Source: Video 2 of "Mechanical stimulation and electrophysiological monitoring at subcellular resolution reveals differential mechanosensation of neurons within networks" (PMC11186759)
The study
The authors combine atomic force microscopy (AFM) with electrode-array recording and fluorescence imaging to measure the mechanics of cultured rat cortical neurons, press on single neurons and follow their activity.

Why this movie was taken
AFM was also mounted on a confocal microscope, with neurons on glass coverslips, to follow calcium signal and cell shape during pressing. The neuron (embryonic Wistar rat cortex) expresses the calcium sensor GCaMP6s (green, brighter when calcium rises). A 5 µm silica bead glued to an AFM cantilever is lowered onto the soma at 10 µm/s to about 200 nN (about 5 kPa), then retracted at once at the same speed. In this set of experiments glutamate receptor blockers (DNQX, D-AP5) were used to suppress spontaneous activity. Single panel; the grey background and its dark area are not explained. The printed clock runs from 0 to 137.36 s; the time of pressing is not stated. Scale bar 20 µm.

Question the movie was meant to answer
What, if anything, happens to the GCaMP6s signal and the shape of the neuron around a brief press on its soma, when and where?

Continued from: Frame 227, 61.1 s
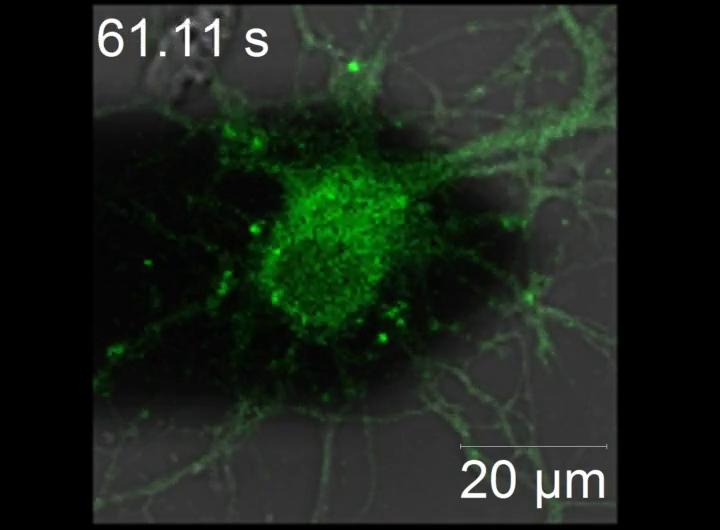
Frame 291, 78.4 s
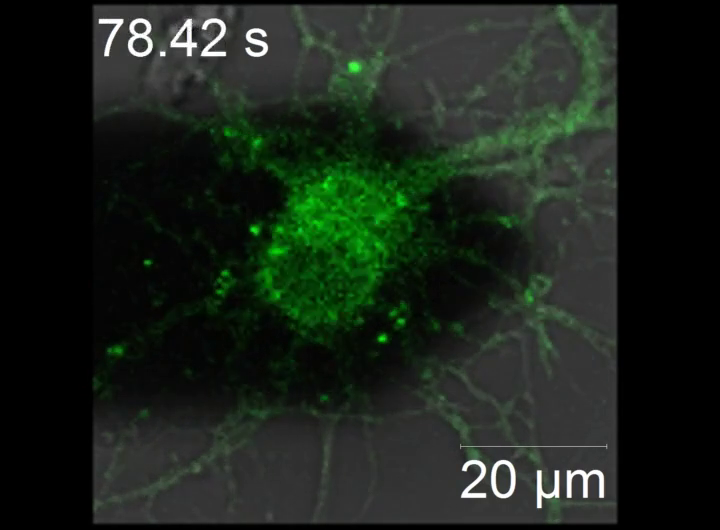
The neuron stays at its resting calcium balance, now almost 50 seconds after the press-evoked rise. GCaMP6s in the soma, thick dendrite and fine neurites varies only in grain, with no second transient in the cell or its neighbours. The pumps and exchangers that cleared the load are probably just offsetting the resting leak, and blocked glutamate receptors leave little synaptic drive to restart firing. The lasting sensor signal and intact processes suggest that the press caused no rapid breakdown, though slower injury could not be judged this early.

The pressed flank now levels off at just over nine tenths of its resting share of the soma's signal, so the dent is nearly refilled; the small remainder could be lasting deformation or a slight focus difference. The nucleus remains a dim oval whose contrast wavers. By 78.4 s the base of the thick dendrite looks more diffuse, while a cluster of puncta beside the soma separates into distinct spots and a neighbouring neurite shows a small loop. A slight focus drift or image grain would explain all three better than calcium, although neurites can also slowly remodel.

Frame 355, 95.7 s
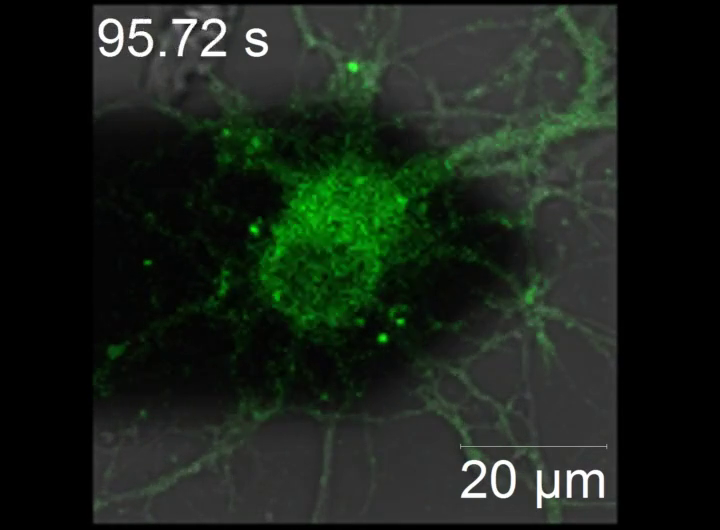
The neuron keeps its calcium at a steady resting level, about 66 seconds after the press-evoked rise. GCaMP6s in the soma, thick dendrite and fine neurites varies only in grain, so no second large transient appears in the cell or its neighbours. Extrusion and leak are probably balanced. The sensor stays in the soma and the neurites remain continuous, again arguing against a lasting membrane tear or rapid breakdown.

The nucleus remains a dim, rounded oval with no trend in contrast. The base of the thick dendrite regains a clearer edge, so its diffuse look at 78.4 s was temporary, as a focus change would give. The small loop on the neighbouring neurite opens by 81.4 s and only short, shifting tips remain, perhaps motile filopodia, though focus changes could contribute. The soma keeps an outline close to the one it had at rest, and the once-pressed flank gains no more signal, so the refilling of the dent has stopped or become too slow to see.

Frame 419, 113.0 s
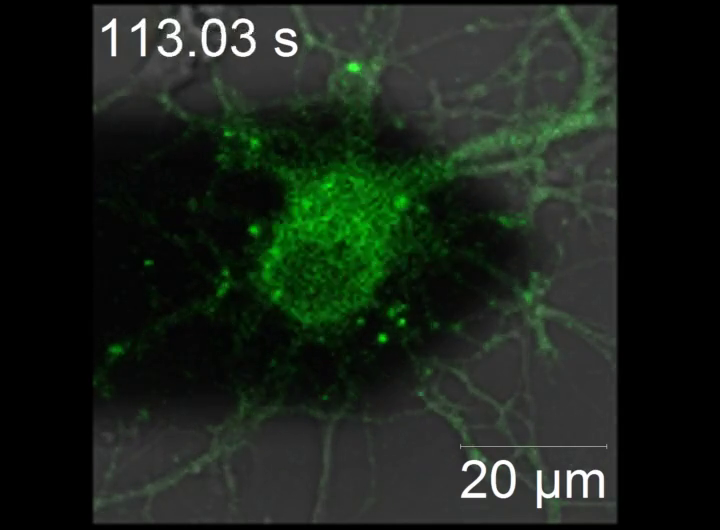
The neuron stays at its resting calcium balance, now about 83 seconds after the press-evoked rise, with still no second large transient. GCaMP6s in the soma, thick dendrite and fine neurites varies only in grain, so extrusion and leak are probably still matched. The steady signal over so long also means that bleaching is mild and that the soma is not losing its soluble sensor, as an open membrane tear would cause.

The nucleus remains a dim, rounded oval, sharper at 101.4 s than at 113.0 s but without a trend. A punctum at the dendrite side of the soma stands out more at 113.0 s as the cytoplasm around it looks softer, which fits a small focus change better than local calcium entry. The soma's outline shows no further clear recovery.

On the neighbouring neurite, a short branch tip shifts between forked and blunt forms without net advance. This is perhaps ordinary actin-driven motility, and nothing links it to the press.

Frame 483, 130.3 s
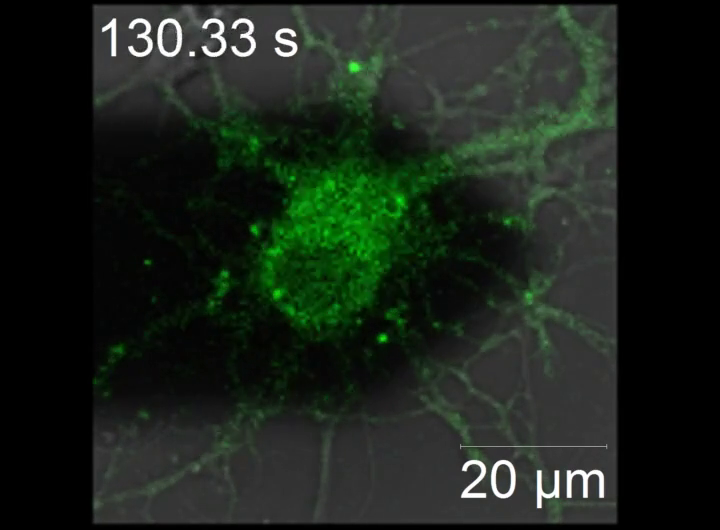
The neuron remains at a steady calcium level, about 100 seconds after its press-evoked rise. GCaMP6s in the soma, thick dendrite and fine neurites varies only in grain, with no second large transient in the pressed cell or its neighbours. Extrusion and leak are probably still matched, and the retained sensor and continuous neurites again argue against an open membrane tear or rapid breakdown. Single spikes and slower injury remain beyond what this movie can show.

The nucleus gains and loses contrast against its rim without a trend, and the soma's outline, close to its resting form, shows no further clear recovery. At 130.3 s, the punctum on the dendrite side of the soma looks like a partial ring, and puncta beside the soma look fainter. The ring is not there a frame earlier, so grain is a likelier cause than an organelle moving or calcium entering. The neighbouring neurite's short tip keeps changing form without net growth.

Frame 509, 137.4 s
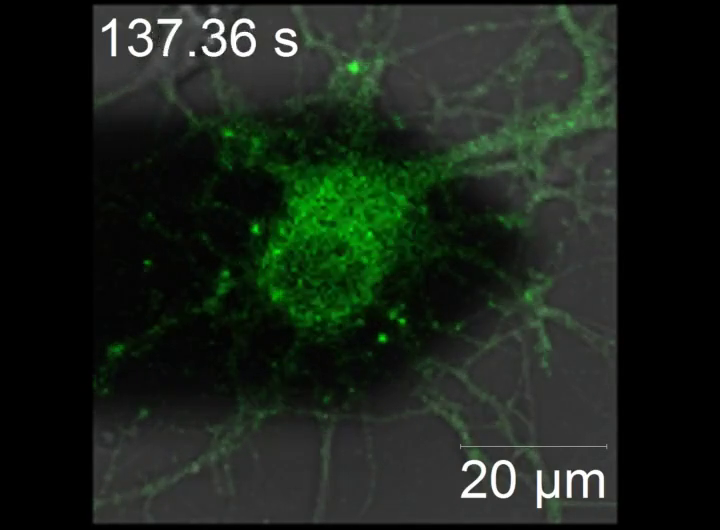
The neuron ends the movie at a steady calcium level, about 108 seconds after the press-evoked rise began. GCaMP6s in the soma, thick dendrite and fine neurites varies only in grain, so extrusion and leak are probably still matched. The partial ring and the faint puncta seen at 130.3 s do not persist, which fits image grain better than organelle movement. The nucleus blends into grainy cytoplasm at 137.4 s after standing out at 134.9 s, which is within its earlier wavering.

Overall, the brief press was followed, within less than a second of the first deformation, by one cell-wide transient, mostly cleared in some eight seconds and gone by about 14. The nucleus followed the cytoplasm with a short lag, and the soma's dent refilled to about nine tenths over the next half minute. The retained sensor and continuous neurites argue against lasting rupture. Nearly all labelled neurites in view brightened almost together with the soma; whether they all belong to this cell is unclear, so spread to neighbours cannot be excluded.

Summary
The neuron rests with low cytosolic calcium, held down by pumps and exchangers, and for nearly 29 s GCaMP6s only flickers. The cantilever descends from about 24 s; the soma first yields at 28.9 s, bulges at 29.2 s, and at 29.5 s, at the deepest point, a pit about 4 µm wide lies beside the nucleus while the neurites are still at baseline. By 29.7 s GCaMP6s saturates the soma and lights the dendrite, fine processes and nucleus. The rise appears to be caught part-way through one scan and to last only about a tenth of a second. Diffusion is too slow for this, so the press probably depolarised the membrane and opened voltage-gated calcium channels throughout the cell. Stretch-activated channels or a small tear could have been the trigger. The cantilever then withdraws until about 35 s. Fine processes fade within about half a second, the soma later; the cytoplasm is steady by about 41 s and the nucleus by about 43 s, several per cent below the level before the press. The dent outlasts the load and refills over roughly ten seconds, reaching just over nine tenths of its resting share of signal by about 60–70 s. No second large transient follows to 137.4 s. Retained sensor and continuous neurites argue against lasting rupture.

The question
The movie largely answers it. It shows one cell-wide GCaMP6s transient, starting between the 29.5 and 29.7 s frames in soma, dendrite and fine neurites, and about nine tenths cleared within eight seconds. Shape changes just before it (first spread at 28.9 s, bulge at 29.2 s, pit at 29.5 s) and recovers more slowly: a notch at 30.8 s, a concave flank at 33–38 s, slow refilling to about 60 s, then an outline close to rest. Contact is inferred from the deformation and the cantilever's shadow, which sharpens until 29.5 s and then softens. In the paper's sustained 5 kPa movie, another neuron flattens within about half a second with a GCaMP6s rise of only about a tenth and no transient, so flattening and the cantilever's arrival do not by themselves mimic this signal; nor does every press evoke it. One pressed cell without a sham approach supports, but cannot prove, causation; the entry route and spread to neighbours stay unresolved.

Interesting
First, clearance is graded. Late in the fall, the fine processes that could be timed well decay in about 1 s, the thick dendrite in 1.6 s, the soma's cytoplasm in 2.2 s and the nucleus in 2.6 s. Greater membrane area per volume could speed extrusion from thin processes, and distance from membrane pumps could delay the nucleus, since the nuclear envelope itself does not measurably slow calcium in hippocampal neurons [PMC1950097]. Fairly sure of the order, less of the cause; test with a lower-affinity sensor, a nucleus-targeted sensor and exchanger or pump inhibitors.

Second, the pressed flank refills with a time constant of about 10 s, several times slower than calcium clears, and stops slightly short of its resting level. This fits viscoelastic recovery of cortex and cytoplasm. Moderately sure, since one focal plane was imaged; test with a membrane label, fast z-stacks and actin or myosin inhibitors.

Third, nearly all labelled neurites in view brighten almost together with the soma; the apparent delay of the dendrite's far branches follows scan order. They may all belong to this neuron, or a neighbour may have responded too, despite glutamate blockers. Uncertain; sparse labelling or a dye fill would settle ownership, and tetrodotoxin or gap-junction blockers would test how the signal spreads.

